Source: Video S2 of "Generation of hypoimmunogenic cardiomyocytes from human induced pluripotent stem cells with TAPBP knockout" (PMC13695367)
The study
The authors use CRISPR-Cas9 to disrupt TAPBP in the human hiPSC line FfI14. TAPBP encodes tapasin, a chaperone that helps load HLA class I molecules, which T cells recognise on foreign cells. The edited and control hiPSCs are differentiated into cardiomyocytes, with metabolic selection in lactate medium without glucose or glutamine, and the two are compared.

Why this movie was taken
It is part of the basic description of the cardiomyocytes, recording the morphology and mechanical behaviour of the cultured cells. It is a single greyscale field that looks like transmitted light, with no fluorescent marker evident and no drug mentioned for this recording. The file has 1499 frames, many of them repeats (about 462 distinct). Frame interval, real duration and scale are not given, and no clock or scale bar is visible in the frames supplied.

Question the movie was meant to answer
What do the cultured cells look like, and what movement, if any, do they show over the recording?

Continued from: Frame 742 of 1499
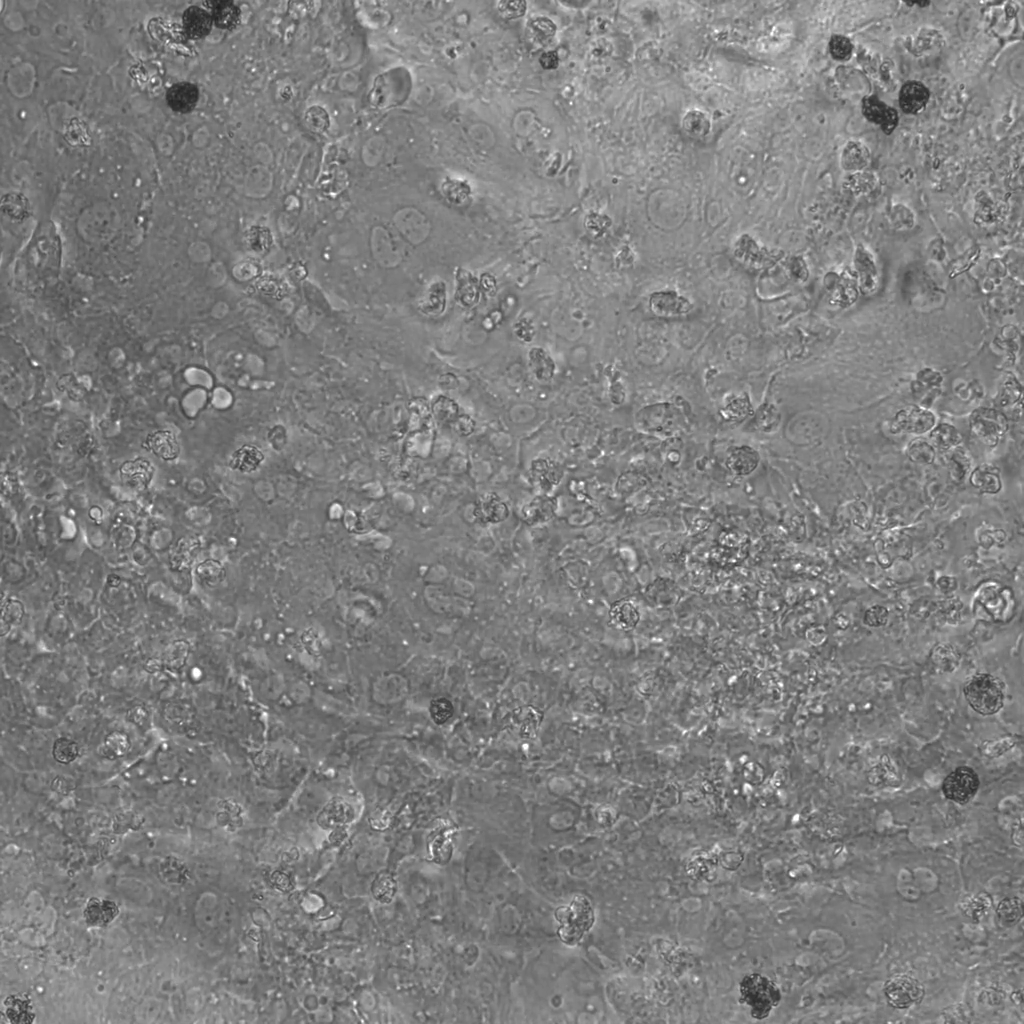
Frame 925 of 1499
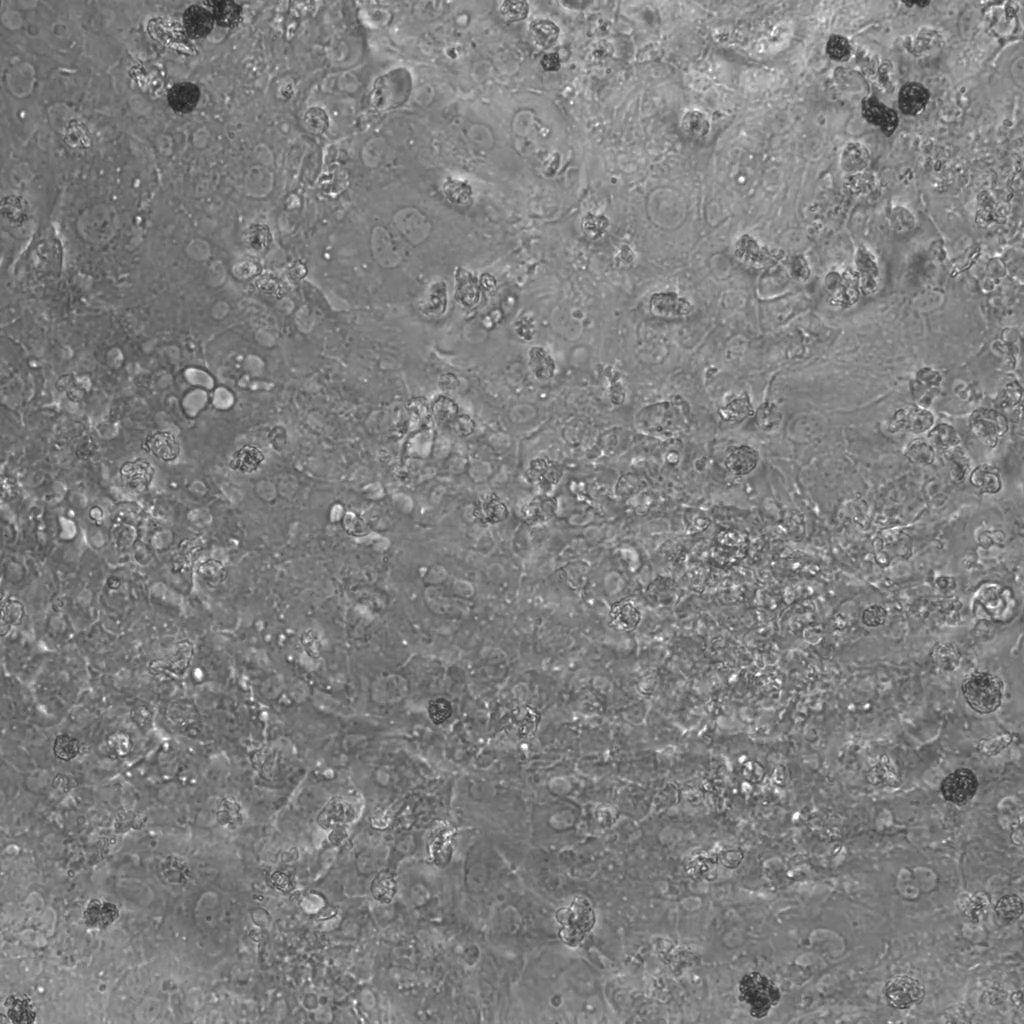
The sheet is contracting again, a third shortening after a long rest. It holds its extended arrangement through about frame 910, starts to shorten between then and frame 916 and is nearly fully displaced by frame 925. Bodies attached near the right side and one at upper left move inward, toward each other, the dark cluster near the lower edge moves too, and the nucleus right of centre blurs. The two dark bodies at lower left separate again, by about 3% of their spacing. The same cells being stretched each time suggests a fixed pattern of stronger and weaker pullers.

Onsets now fall near frames 295, 604 and 914, about 310 frames apart, the first hint of a regular rhythm, and no other contraction comes between them. hiPSC-derived cardiomyocytes commonly pace themselves, because weak inward-rectifier potassium current, pacemaker current and calcium cycling let the resting membrane drift to threshold; that would explain beating without an evident stimulus. Without a frame interval no rate follows.

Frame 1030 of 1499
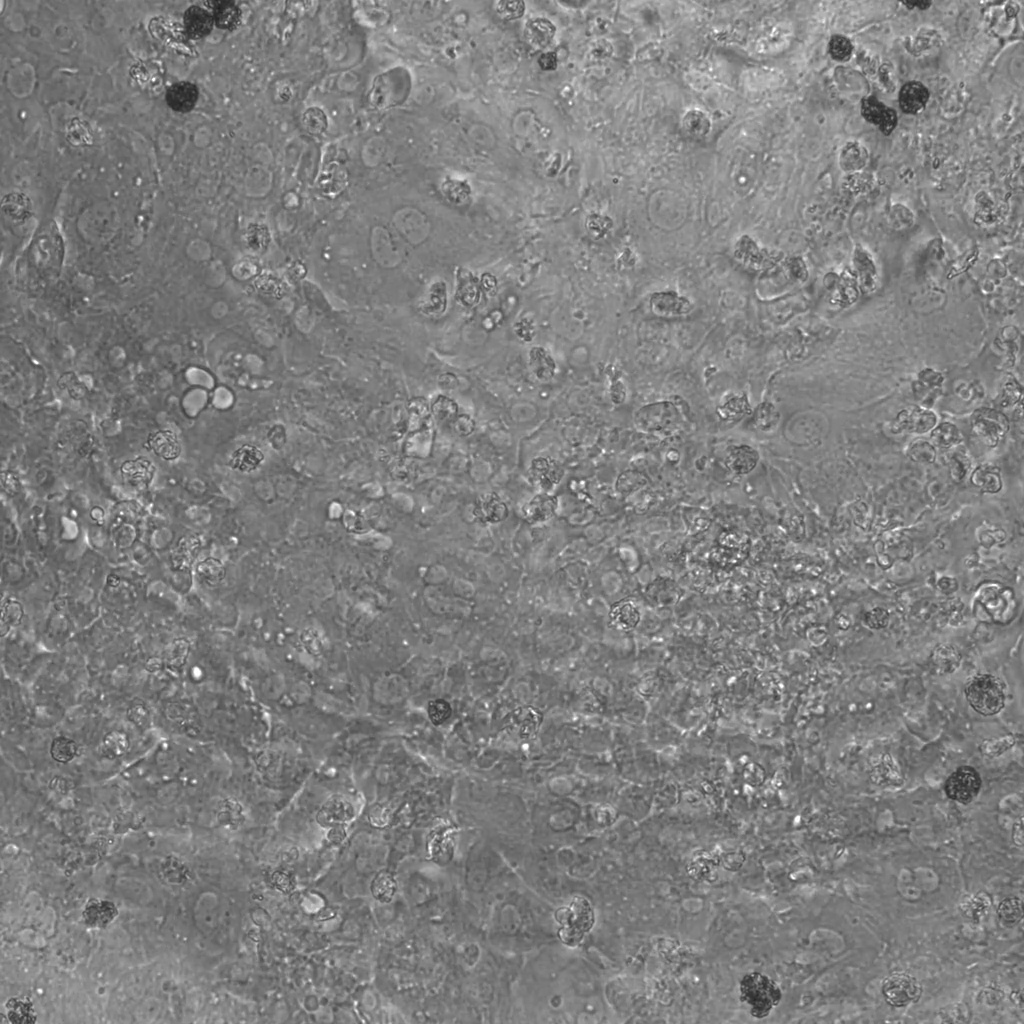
The sheet has held its third contraction through most of this interval and is only now beginning to let go. Shortening grew to about frame 950 and persisted through about frame 1015, when the two dark bodies at lower left were still pulled apart. By frame 1030 their gap has shrunk to about 1% above rest, but most attached bodies elsewhere are still displaced, so the whole sheet is not yet relaxed.

Release is uneven. The right part of the crowded, granular region, which had been drawn inward, is now lengthened past its resting size by a percent or so, with bodies near the right side displaced outward, while cells toward the upper left are still shortened. Cells that relax first are probably being stretched by neighbours that still pull. Onset, by contrast, was nearly simultaneous across the field. In another study of spontaneously beating hiPSC-derived cardiomyocyte sheets, contraction was synchronous while relaxation spread from one region, which the authors linked to regional calcium uptake and possible passive stretch (PMC7511828); calcium is not measured here.

The nucleus right of centre is already crisp although the sheet is still strained, so its outline is not a safe sign of rest. Without a matched control or a frame interval, nothing here ties the timing to tapasin loss.

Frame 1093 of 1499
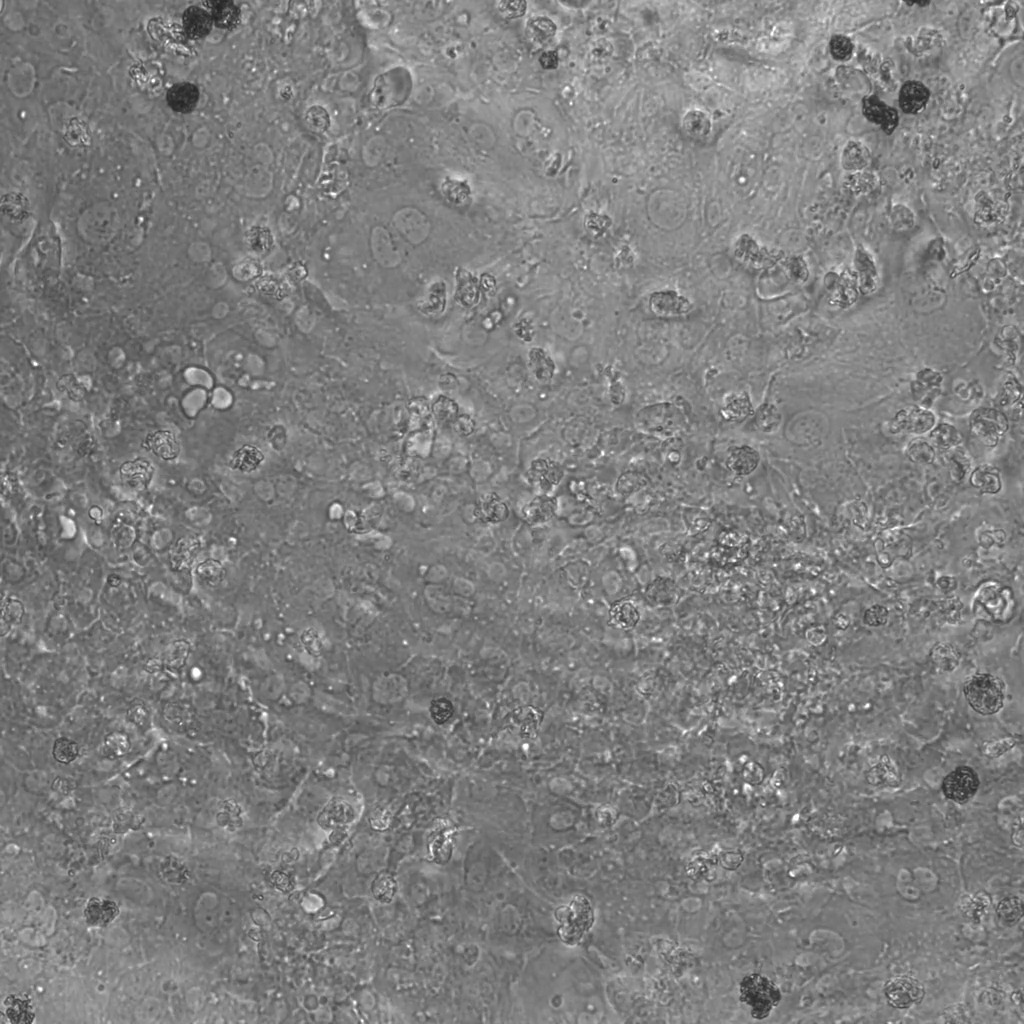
The sheet has completed its release and entered the long rest between contractions. Most of the remaining shortening is given up by about frame 1057, after which only a faint, slowing return continues to frame 1093. Bodies attached near the right side move inward as the stretch seen at frame 1030 is undone, and several at left move the opposite way. The two dark bodies at lower left close the last part of their gap, and the nucleus right of centre stays crisp.

The inward motion on the right is therefore recoil rather than a weak new contraction: the late-relaxing cells stop pulling, and the cells they had stretched go back to resting length. A quick release followed by a slow tail resembles the fast and slow relaxation phases seen in other hiPSC-derived cardiomyocyte sheets, where the fast phase was attributed mainly to calcium uptake into the sarcoplasmic reticulum and the slow one partly to calcium extrusion by sodium-calcium exchange (PMC7511828). Viscoelastic settling of cytoskeleton, junctions and adhesions would look similar, and this view cannot separate them. If the spacing of about 310 frames holds, the sheet should next be shortened near frame 1235.

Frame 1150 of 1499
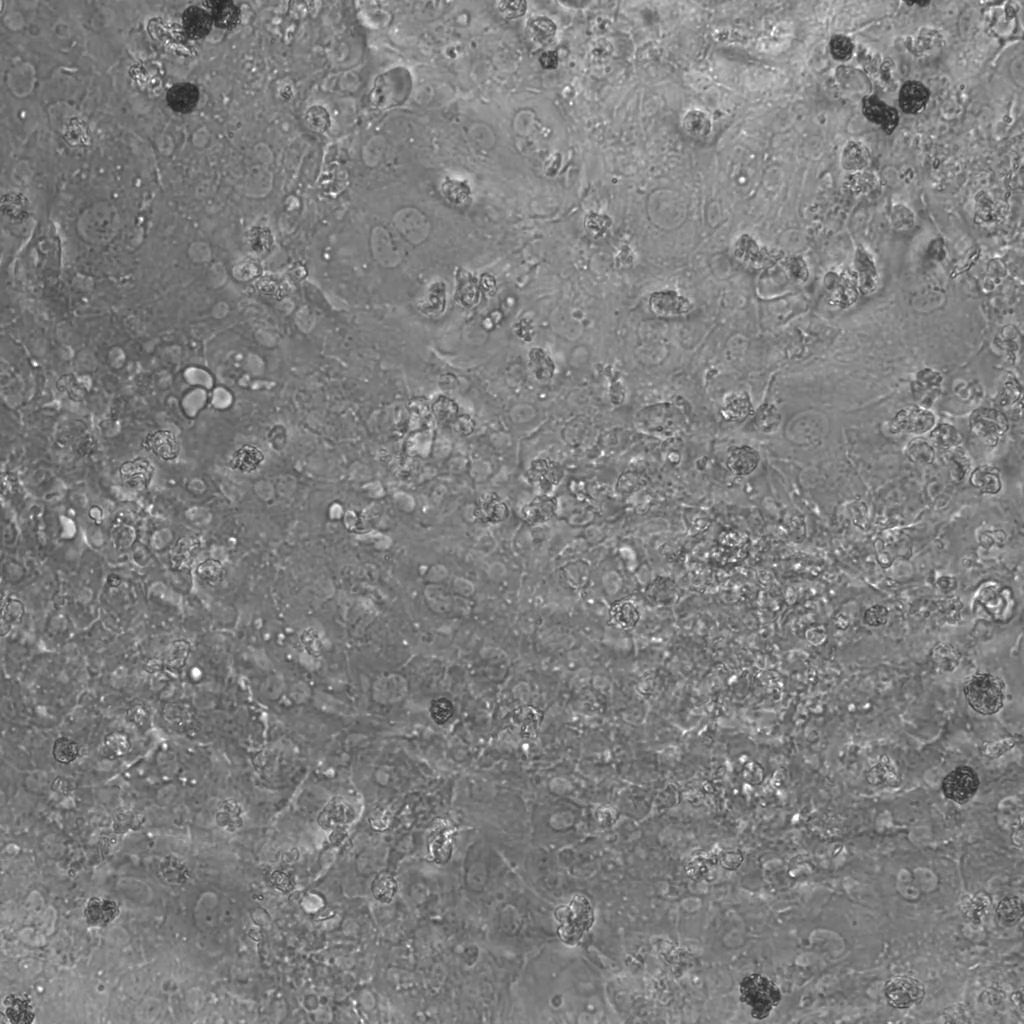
The sheet is at rest, and the slow tail of relaxation seen up to frame 1093 has almost died away. Bodies attached near the right side, the two dark bodies at lower left and the dark cluster near the lower edge all hold their places, and the nucleus right of centre stays crisp.

The bodies that moved inward near the right side have not moved back out, as expected if that motion was the end of the third release and not a separate weak beat. The cells have probably reached a mechanical balance in which low calcium keeps most cross-bridges detached, although steady residual tone would look the same. This quiet stretch fits the tentative rhythm, with the sheet next expected to be shortened near frame 1235, and no beat interrupts it.

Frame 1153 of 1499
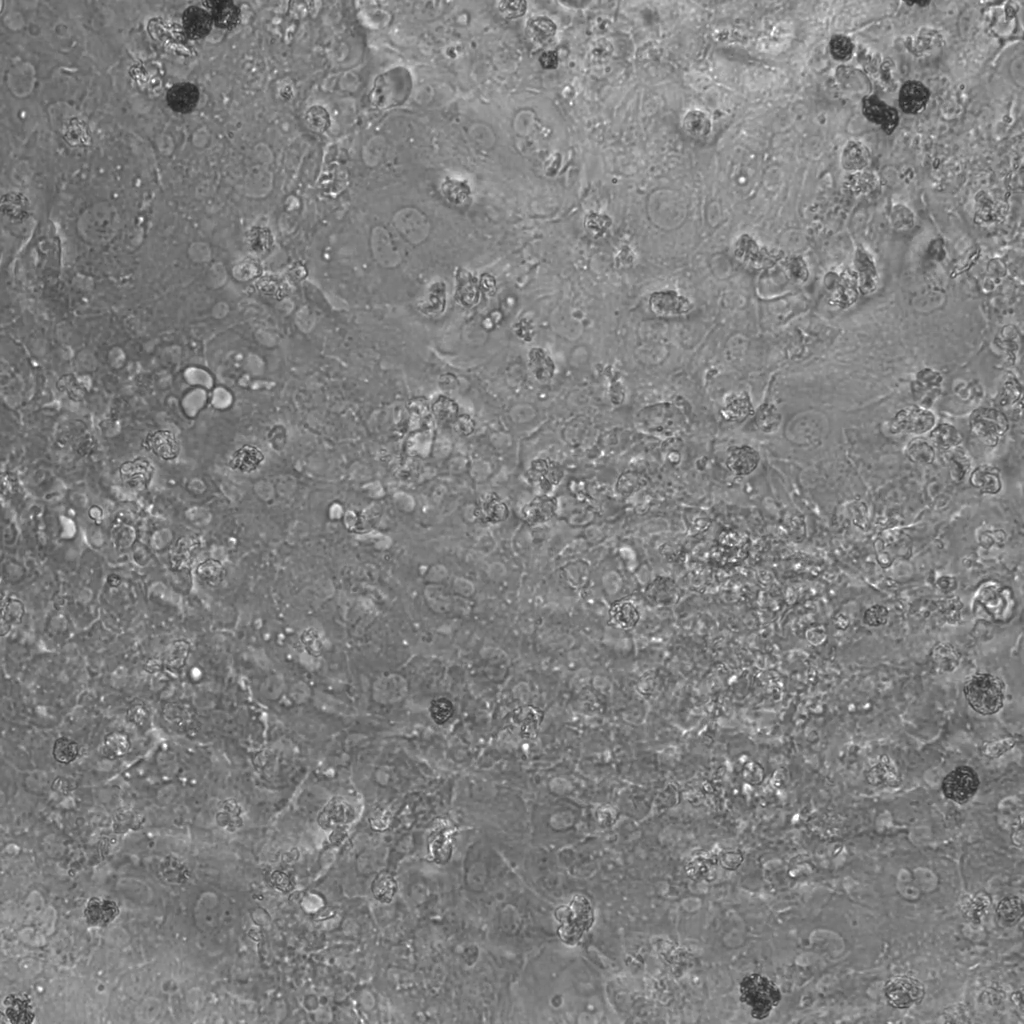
The sheet is still at rest, with no contraction visible over these three frames. The crisp nucleus right of centre, the clustered bodies near the right side and the fine processes bordering the crowded, granular region all keep their places and outlines, so neither the strong pullers nor the cells they stretch are changing length. This is what a layer in mechanical balance should look like, with adhesions and cell junctions holding the cells while most cross-bridges are probably detached; steady low tension would look the same.

The interval is so short, and repeated frames so common in this file, that it may hold only one or two distinct moments. It therefore barely extends the quiet spell and does not test the tentative rhythm, whose next shortening is still expected near frame 1235. It also says nothing about whether losing tapasin affects beating.

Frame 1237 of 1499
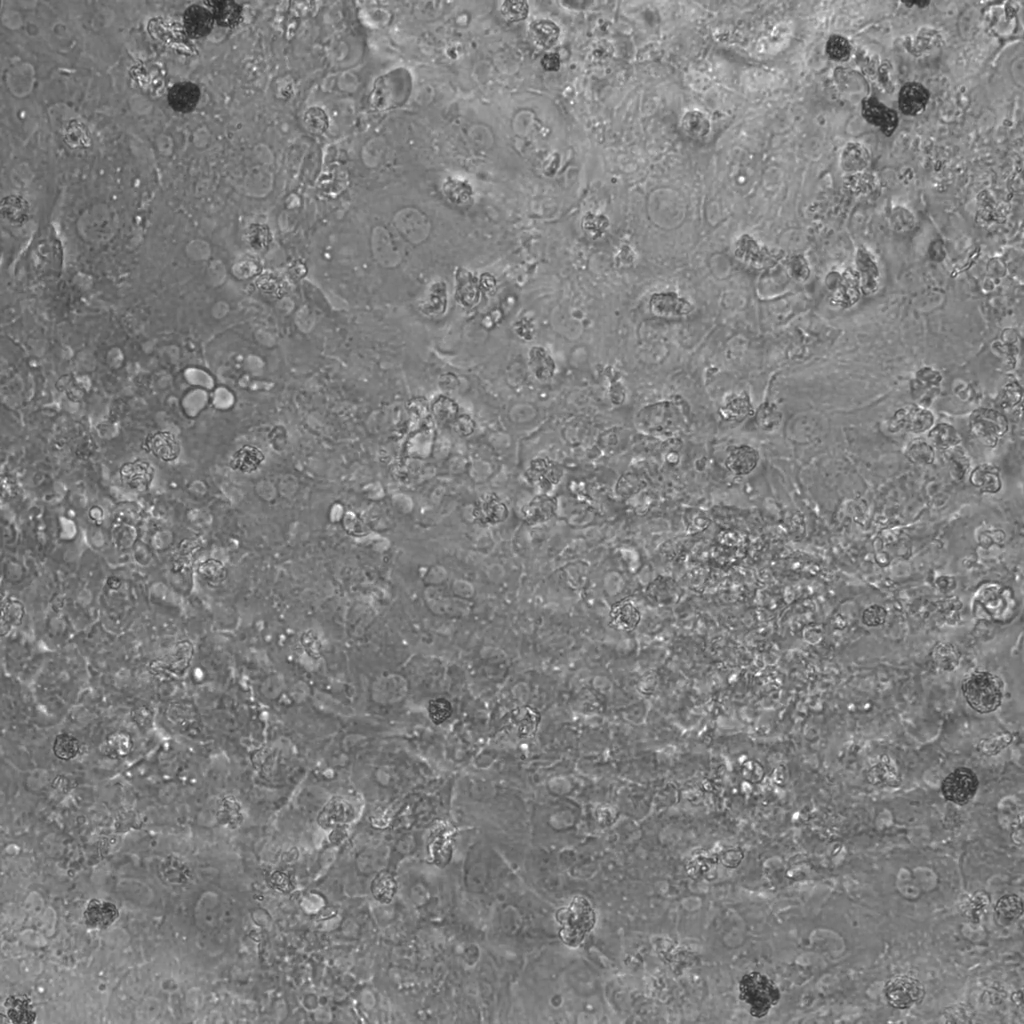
The sheet is contracting a fourth time, close to the predicted frame 1235. It stays at rest through frame 1223 and is well shortened by 1237, so nearly all of the onset fits within 14 frames. Bodies attached near the right side and one at upper left move inward, toward each other, the nucleus right of centre blurs, and the two dark bodies at lower left separate by about 3% of their spacing. The same cells are stretched again, so the division between stronger and weaker pullers looks stable, and most of the moving parts of the sheet start within a few frames of one another, as coupled cells would.

The four half-way points of shortening, near frames 301, 607, 919 and 1228, are 306 to 312 frames apart with no beat between them, and frame 1 fits as an earlier one already under way, which strengthens the case for steady pacing. An abrupt start after a long rest suits a membrane drifting to threshold, then firing and releasing calcium, though neither voltage nor calcium is measured. The absolute rate and any tapasin effect remain unknown.

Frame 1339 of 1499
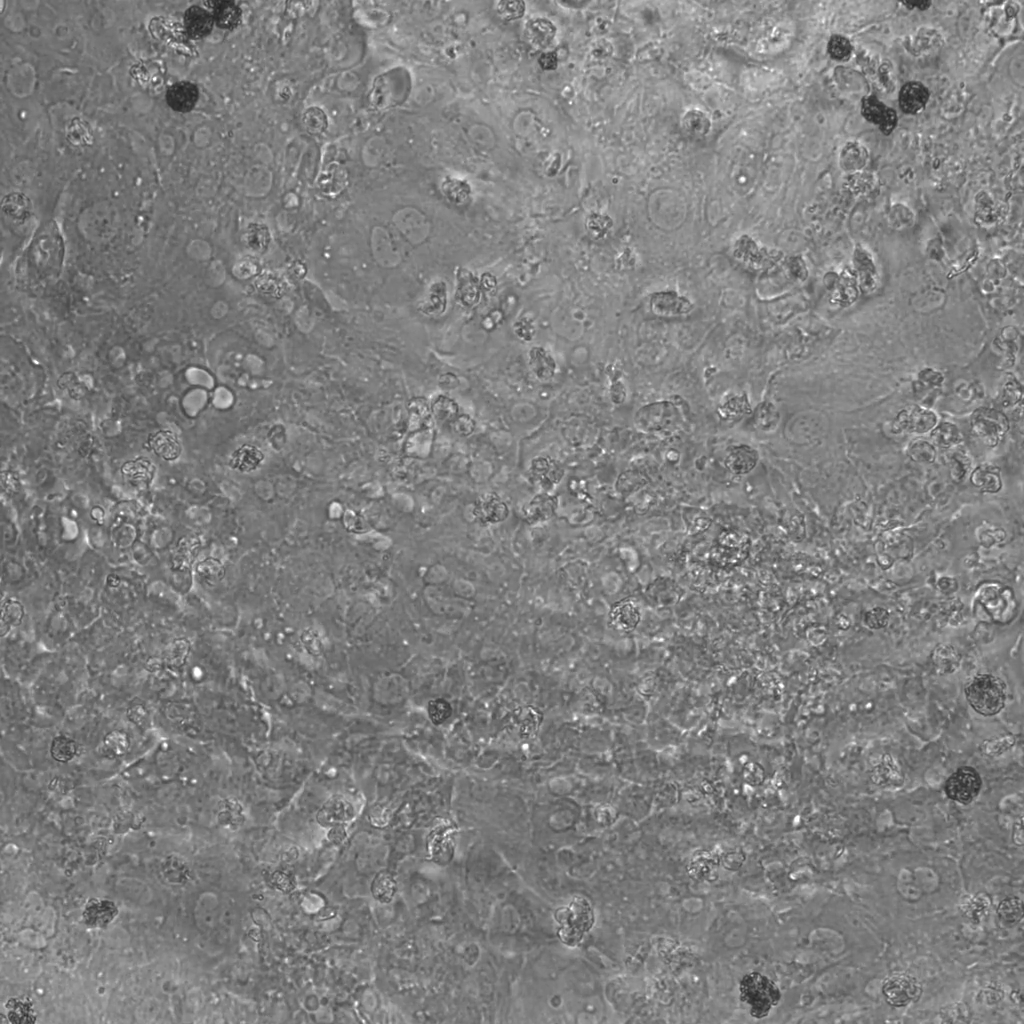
The sheet has held its fourth contraction through most of this interval and is now starting to let go, at the same point in the cycle as frame 1030. Shortening was complete by about frame 1255 and still strong at frames 1271 to 1288, when the two dark bodies at lower left stood about 5% farther apart than at rest. By frame 1339 that gap is mostly closed, and the nucleus right of centre is crisp, but most attached bodies elsewhere are still displaced.

The strain has changed shape as it fades. Bodies near the right side have swung outward past their resting places, and the right part of the crowded, granular region is again stretched beyond its resting size, while cells toward the upper left and near the centre remain shortened. Cells that relax first are probably being pulled by neighbours that still contract, in the same arrangement as in the third beat. That repeat suggests stable regional differences in how long cells stay active, perhaps in action potential length, calcium uptake or load, none of which is measured.

The hold lasts far longer than the onset, as a long action potential plateau would allow. If the spacing of about 310 frames persists, the next onset would fall near frame 1533, after the recording ends, so later quiet would not imply arrest.

